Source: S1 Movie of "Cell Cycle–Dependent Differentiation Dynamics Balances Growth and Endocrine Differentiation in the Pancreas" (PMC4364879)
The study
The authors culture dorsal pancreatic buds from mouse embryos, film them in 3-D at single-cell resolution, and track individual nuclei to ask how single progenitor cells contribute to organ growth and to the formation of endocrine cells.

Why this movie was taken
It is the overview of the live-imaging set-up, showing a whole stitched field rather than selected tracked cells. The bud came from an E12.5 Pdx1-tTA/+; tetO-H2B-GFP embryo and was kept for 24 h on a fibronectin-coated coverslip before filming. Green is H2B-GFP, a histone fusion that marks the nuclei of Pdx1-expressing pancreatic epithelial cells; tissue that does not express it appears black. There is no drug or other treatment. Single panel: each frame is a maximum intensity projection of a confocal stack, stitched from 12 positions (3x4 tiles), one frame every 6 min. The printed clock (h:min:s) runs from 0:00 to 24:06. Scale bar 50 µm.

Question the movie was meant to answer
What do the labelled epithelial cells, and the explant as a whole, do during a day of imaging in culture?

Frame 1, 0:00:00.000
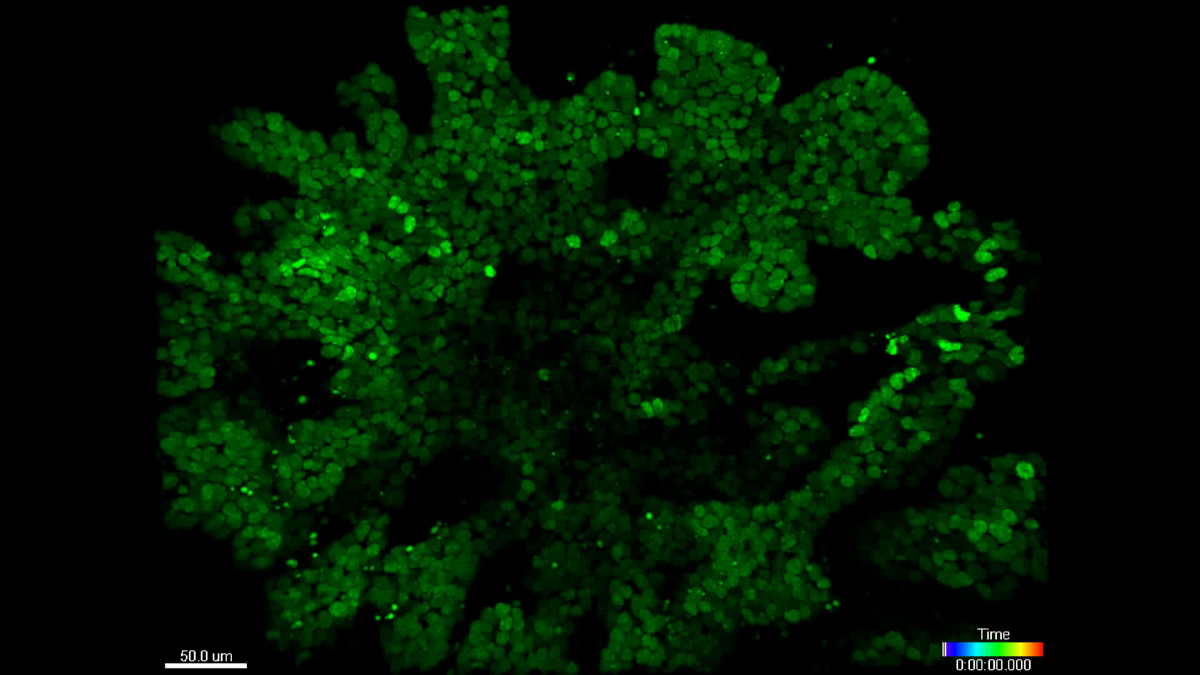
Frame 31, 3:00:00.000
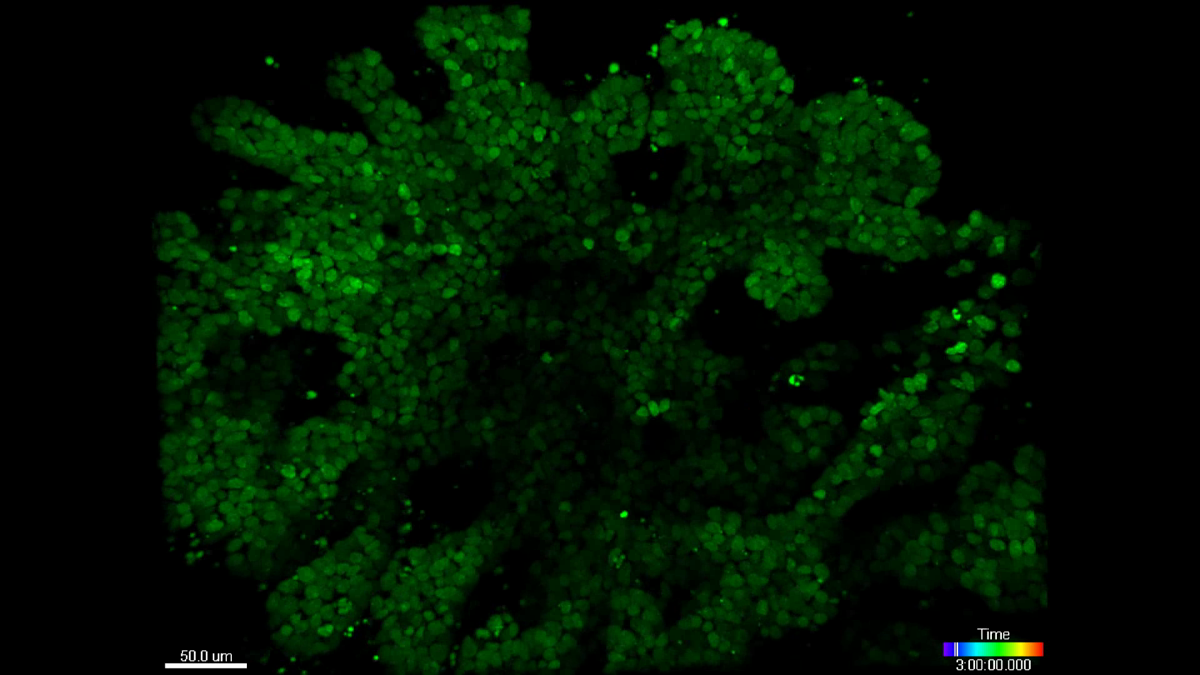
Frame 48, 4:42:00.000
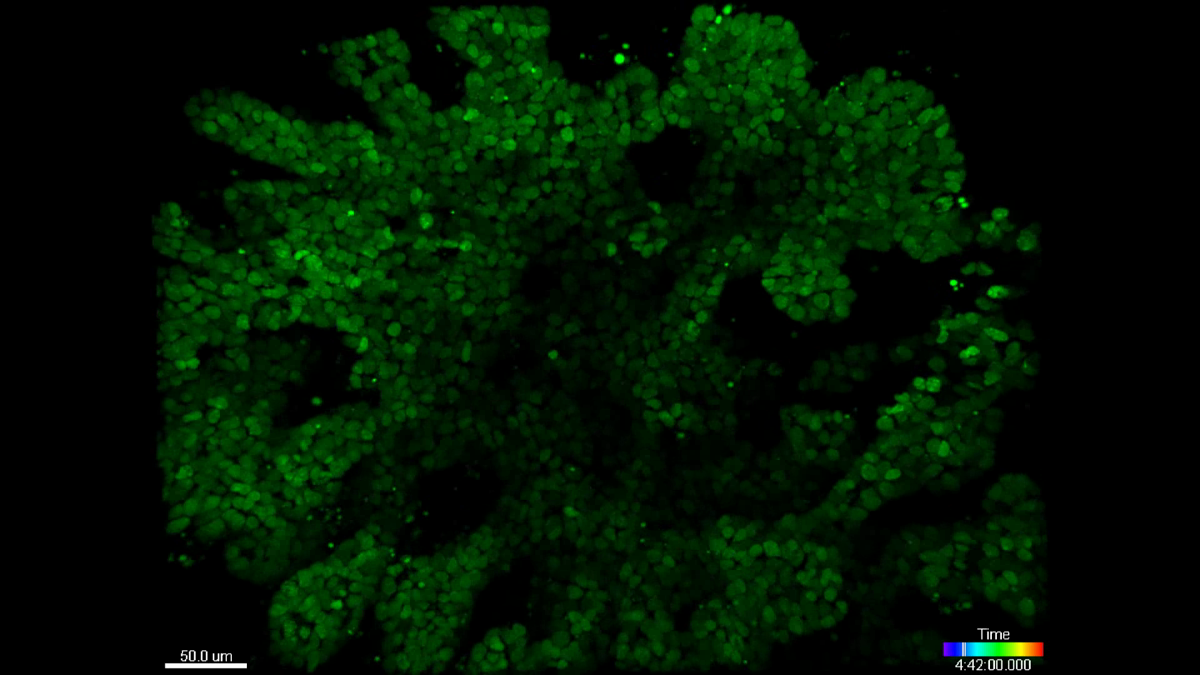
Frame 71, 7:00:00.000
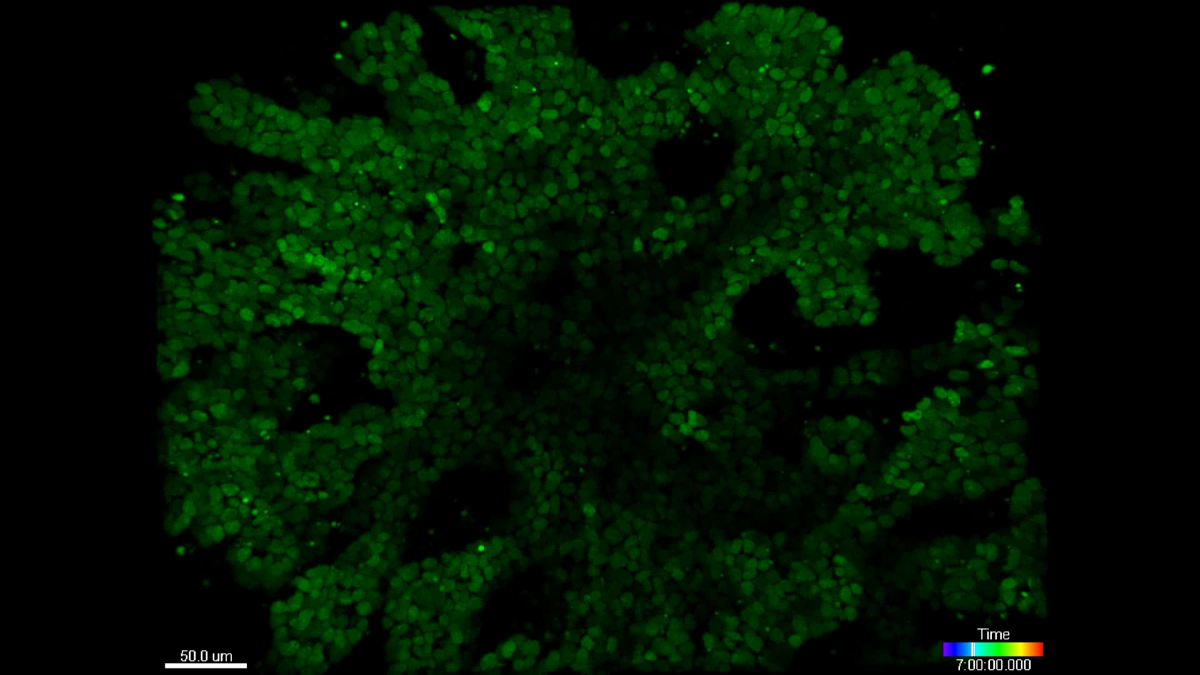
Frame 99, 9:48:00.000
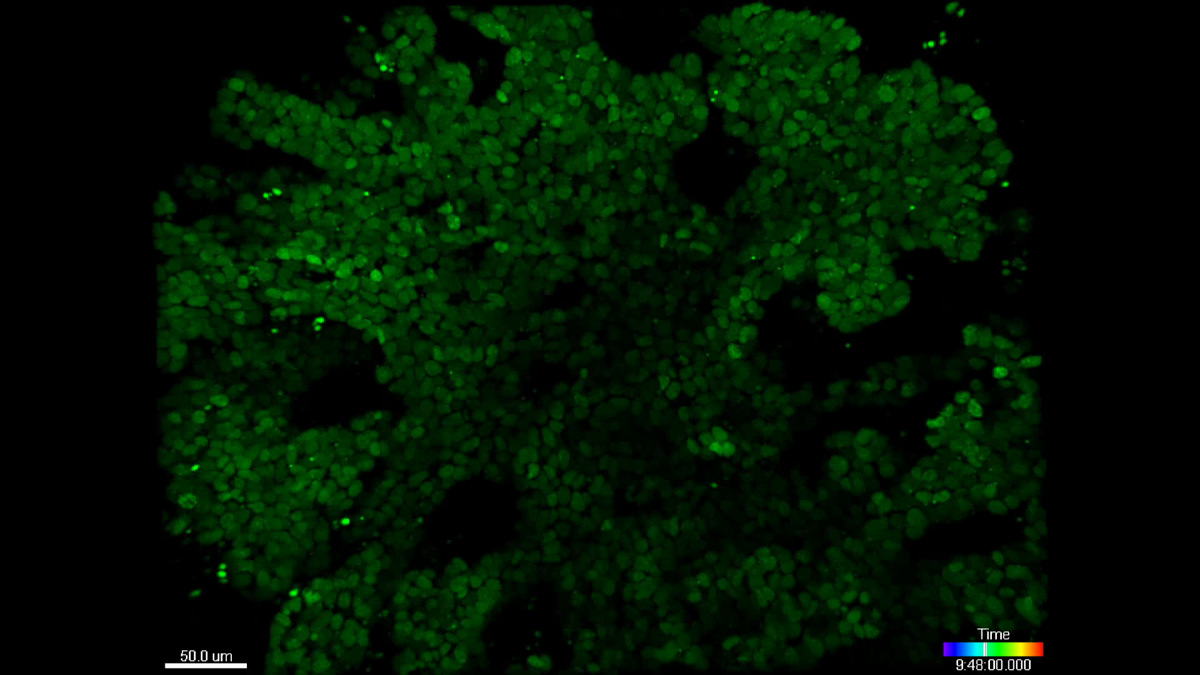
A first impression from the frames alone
A small cluster of brighter nuclei stays together while the tissue carries it far, and passes through a rosette stage. Seen: two or three nuclei, brighter than the dim tissue around them, can be followed in the lower core from the start. They travel about 130 µm with the tissue, form a compact ring around a small dark centre near 17:36-17:42, and loosen by the end. Most other local structures (bud, notch, core openings) change or vanish within hours, so a coherent cluster lasting a day is unusual. Established knowledge: endocrine cells cluster, progenitors form rosettes around microlumens, and sister cells can stay together. Inference: it could be a clone, a microlumen or a young endocrine cluster. Retained brightness would fit few divisions, but reporter expression is not shut off here, so brightness alone cannot show that.

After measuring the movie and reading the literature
Bright nuclei stay together, perhaps an endocrine cluster
In one cultured mouse pancreas bud, two bright nuclei stayed side by side for about 18 hours while the tissue carried them, and the paper's own stain of the same bud suggests, without proving it, that their group had left the progenitor state.

In the lower core of one bud, two nuclei that begin among the brightest in the field can be followed all day. They start 7.7 µm apart, are within 11.1 µm at 20 of 21 sampled frames up to 18.4 h, then part to 18 µm. Both end 135-141 µm away. Their neighbours move similarly, so the tissue carries them.

Several measurements go against the first description. The bright group is not constant. Of the four ring nuclei at 17.6-18.4 h, two are the founders and two were dim when first tracked; one of those was already adjacent and merely brightened, and only the other closed in. Brightness is not steady: A dips early and B fades below the field's 95th percentile. A blind search finds the cluster at three of five frames, not at 1 or 61. The ring is clear for about an hour, and ring-like spots are common. It does not come from the brightness step at frame 178. Staying neighbours so long cannot be called rare: only four control pairs reach 14 h, and one stayed close.

Neither founder was seen to divide, so a clone made during filming is unlikely; earlier kinship is untested, and the paper's sister-distance plot allows it.

The source paper holds part of the test that the first reader asked for. S1 Fig F-I is this explant, fixed after filming. The cluster can be recognised by position and shape. Its brightest nuclei are green in the merge, with little SOX9 or NEUROG3 colour, among SOX9-positive neighbours. The NEUROG3 panel is hidden there by an inset. In an unfilmed control the authors mark similar GFP-bright groups as endocrine clusters, and the S2 stack shows them poor in E-cadherin and aPKC.

The best reading is a small, probably endocrine group past the progenitor stage: about 65%. The persistence is seen; the identity is inferred. There is no hormone stain, the match is by eye, the core stains weakly, and bright H2B-GFP did not mark Neurog3-RFP cells in S6. Apparent recruitment could be a change of depth, which a projection cannot separate. A microlumen rosette is less likely but not excluded.

Aggregation of endocrine progenitors is known from lineage tracing (PMC7541446, abstract), and coalescence has been filmed in zebrafish (PMC5818004, abstract). What is left is one day-long case. Tracking A-D in the original z-stack, with a hormone stain, would settle it.

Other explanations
1. A clone made during filming: about 5%. No division of 2 of 2 founders seen; C and D are separate nuclei when first tracked. Kinship before frame 1 is untested: A and B, or C and D, could be sisters. In the paper's S8 Fig many daughters are within 10-20 µm at 20 h, so spacing cannot decide.
2. Polarised rosette round a microlumen: about 12%. FOR: four nuclei round a dark centre for about 1 h. AGAINST: brief, ring-like spots are common, SOX9-low. No apical marker in G-I at this place that I could read, so not excluded.
3. Depth and projection: nuclei at different depths, or rising towards the objective, look grouped or brighter: about 18%. FOR: C and D brighten, A dips at frame 41, B fades. AGAINST: A and B move together for 18 h. This cannot be tested without z.
4. Display step at 177/178: rejected, group visible before it.
5. Dying or mitotic nuclei: unlikely; smooth outlines for a day, unlike the small saturated debris nearby.

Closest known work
PMC4364879 (source; the only paper opened): endocrine clusters marked in a fixed control explant, SOX9/NEUROG3 stain of this explant, sister spacing plotted. Left as new: the time course of one such group.
Abstracts only, not opened: PMC7541446, mouse islets form by aggregation of multiple endocrine progenitors; clonal tracing, not live. PMC5818004, live islet-cell coalescence in zebrafish; active motility, whereas this group rides the tissue. PMC2628879, endocrine cells delaminate, aggregate and migrate in mouse. PMC10482429, islet aggregation depends on matrix and adhesion. PMC6080801, microlumens become ducts; bears on rival 2.

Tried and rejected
Ring made by the brightness step at 177/178: rejected. Ring as unusual: not supported, detector finds hundreds per frame. Constant bright membership: rejected. Active migration: not supported, neighbours move alike. Both joiners moving in: rejected for C, which was already adjacent. Steady brightness: rejected, A dips and B fades. High GFP as an endocrine marker: not supported in S6. Pair-persistence null beyond 10 h: too few tracks.

